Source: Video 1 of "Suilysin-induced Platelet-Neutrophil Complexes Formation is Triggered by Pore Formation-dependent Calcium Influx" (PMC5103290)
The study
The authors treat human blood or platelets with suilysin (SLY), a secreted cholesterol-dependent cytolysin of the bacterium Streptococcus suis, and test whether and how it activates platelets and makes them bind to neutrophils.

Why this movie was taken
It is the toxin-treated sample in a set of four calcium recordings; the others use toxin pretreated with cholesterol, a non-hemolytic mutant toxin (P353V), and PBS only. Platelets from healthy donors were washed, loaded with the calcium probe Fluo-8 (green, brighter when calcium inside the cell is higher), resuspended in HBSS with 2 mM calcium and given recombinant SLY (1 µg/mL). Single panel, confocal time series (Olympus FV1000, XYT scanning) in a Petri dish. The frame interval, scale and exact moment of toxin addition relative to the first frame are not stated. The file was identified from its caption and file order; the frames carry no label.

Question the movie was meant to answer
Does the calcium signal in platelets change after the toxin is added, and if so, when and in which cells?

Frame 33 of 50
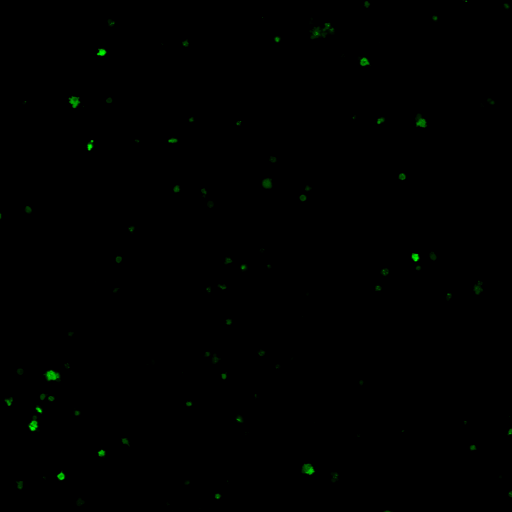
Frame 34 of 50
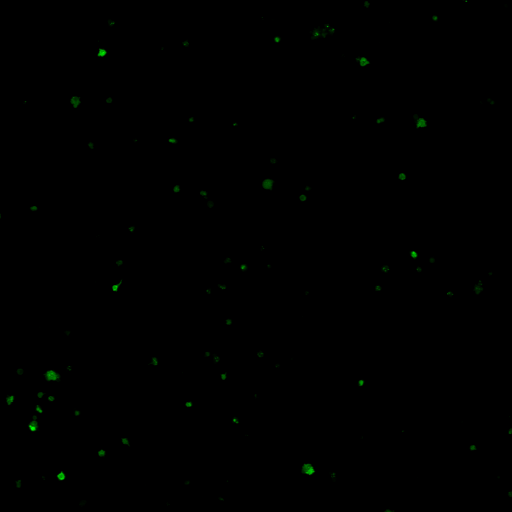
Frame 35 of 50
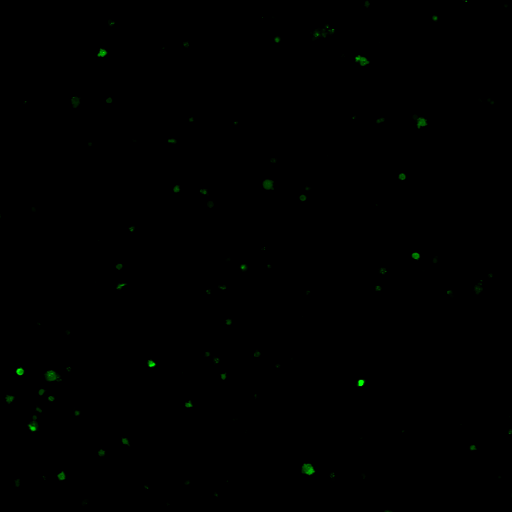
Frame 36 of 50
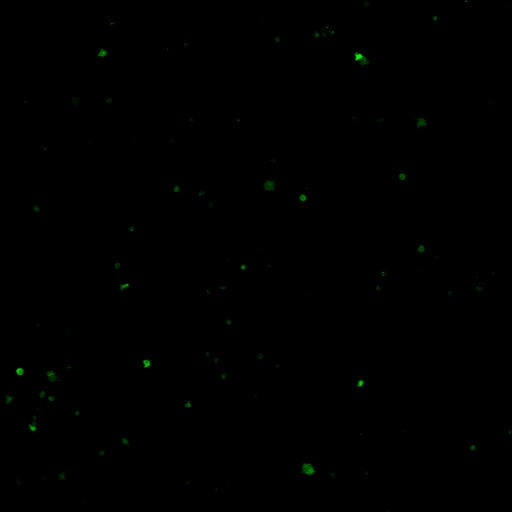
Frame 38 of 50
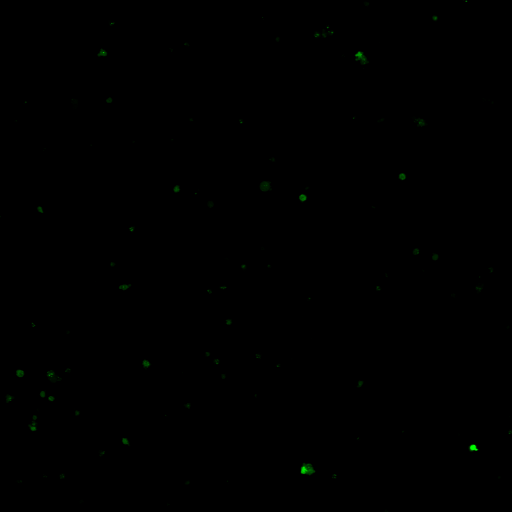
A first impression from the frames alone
Flooded platelets lose their even signal but keep a few fixed, long-lasting bright spots. Seen: after the flood collapses, the large lower-left platelet is reduced to a small cluster of discrete spots. From about frame 38 to 50 the spots keep much the same arrangement. The left-of-centre cell shrinks to one compact spot that also lasts to the end, and the top group becomes a scatter of spots. Platelets that never flooded stay evenly dim. Known: ester-loaded dyes can enter organelles, and pores can release small cytosolic dyes. Inference: the cytosol has emptied while an internal compartment (mitochondria, granules or dense tubular system) keeps dye, and perhaps calcium. The remnants may therefore show which membranes suilysin cannot reach. Condensed cell debris holding bound dye is an alternative.

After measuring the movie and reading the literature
Toxin-hit platelets dim but keep bright specks
In one recording, 7 of 8 platelets that flooded with calcium after a bacterial toxin then lost most of their dye signal and shrank to small specks, which in 2 of 4 cells measured faded no faster than the dye in undamaged platelets.

No test in these files can identify the specks: there is no organelle marker, calcium-insensitive dye or chelator, and only one active-toxin movie. What follows separates what is seen from what is inferred.

Seen. When suilysin reaches a platelet, Fluo-8 signal floods the cell and collapses, leaving specks. Of 8 early-stationary cells whose signal rose more than threefold, 7 shrank below half their bright area by frame 50; one did not. In the large lower-left platelet the bright area drops from 50-76 to 6-10 pixels and its body from 22 to 3, while speck pixels end at 55-67. The left-of-centre platelet leaves two or three specks. A platelet even until frame 43 floods at 44 and is speckled by 49-50.

Persistence is mixed. In the two main cells the specks keep 0.72 and 0.74 of their light from frame 38 to 50, like two intact platelets. In two others they keep 0.31 and 0.58. Speck patterns also shift more than intact cells do. Specks outshine the same pixels before the flood in 2 of 5 cells and are dimmer in 3.

Controls. Among cells visible early and late, 12 of 21 became spotty with toxin (11 of 20 without a lost cell), against 2 of 34 in PBS, 1 of 22 with cholesterol and 5 of 27 with P353V. The P353V difference is modest (p=0.035; late-only, p=0.09). Only 21 of 50 toxin cells could be compared, so the rest are unknown. Not all unflooded cells stay even: (51,398) turns speckled without a flood, and flooded and unflooded cells did not differ in late area (p=0.32). A strict link from flood to speck is therefore unproven.

Inferred. Pores probably admit calcium, then let free dye out (about 0.8): calcium recovery should restore the even pre-flood glow, and the paper's LDH release of about 28%, blocked by cholesterol and absent with P353V, shows leaky platelets. Whether dye stays in sealed organelles or on condensed residue is open, about even.

The paper plots whole-cell means (Fig. 4A) and discusses influx; specks are not mentioned. The nearest paper opened suggests dye sequestration or leakage in badly porated cells (PMC7247012); surface-selective opening by digitonin is known (abstracts). What remains new is the single-platelet description after suilysin, a result expected in kind, and a caution that falling traces in such cells need not mean calcium recovery.

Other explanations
(1) Dye bound to condensed residue in a dead ghost, no sealed compartment. For: damaged cells, 2 mM calcium outside keeps bound dye bright, specks dimmer than before in 3 of 5. Against: nothing decisive; bleaching-only fading in 2 of 4 fits tight binding as well as a sealed organelle. About 0.35. 
(2) Focus change, or cell detaching and leaving adhesion points or microvesicles on the glass. For: one optical plane, 29 of 50 toxin cells lost or moved by the end. Against: intact neighbours keep correlation 0.96-0.99; specks lie inside the former outline. About 0.1 as main cause. 
(3) Calcium returns to rest, dye retained, organelles still loaded. For: signal is calcium-dependent. Against: body ends at 3 from 22 and 1 from 35, while bleaching in intact cells removes about half. About 0.1. 
(4) Thresholding, compression or bleaching makes even dim cells look spotty. Against: PBS cells dim to 0.42 with area ratio 0.93. For: P353V cells shrink somewhat too (ratio 0.64, 5/27); black level is clipped (median 0), so residual body signal is underestimated. About 0.03. Rivals 1-3 are not mutually exclusive.

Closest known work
Nearest opened: PMC7247012 (passages): Calbryte/Fluo-8 cells porated by electric pulses, where the authors suggest dye sequestration or leakage from badly damaged cells; different cells and agent, no lasting specks described in passages read. 
PMC5103290 (source, opened): same movie, calcium peaks and LDH; no subcellular reading. 
PMC5065993 (same group, passages): suilysin, Fluo-8 by plate reader, LDH and ATP release; no single-cell view. 
PMC8608364 (passages): platelet cytosolic and mitochondrial calcium, high-affinity dye saturation; no toxin. 
PMC12418099, PMC3407092 (abstracts only): digitonin opens the surface membrane and spares organelles. PMC6215193 (opening only): review of toxin calcium influx. 
Left as new: single-platelet description of speckled remnants after suilysin with their controls; mechanism is expected in kind. No such report found, in a search limited to titles and abstracts.

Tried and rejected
Mis-mapped coordinates in a check (empty boxes, wrong cells) were corrected in a check. Late-only speck area, toxin against P353V, was not significant (p=0.09); P353V cells are small from the start, so the matched early/late test was used (p=0.035). Flooded against unflooded late area was not significant (p=0.32); neighbours enter apertures and at least one unflooded cell turns spotty, so a strict link between flood and specks is not shown. Plain bleaching and global focus drift rejected with intact neighbours and PBS. Entries (479,441) and (94,459) in a check are passing or lost cells; without the second the count is 11/20. Size-based organelle identity not pursued: no scale bar.

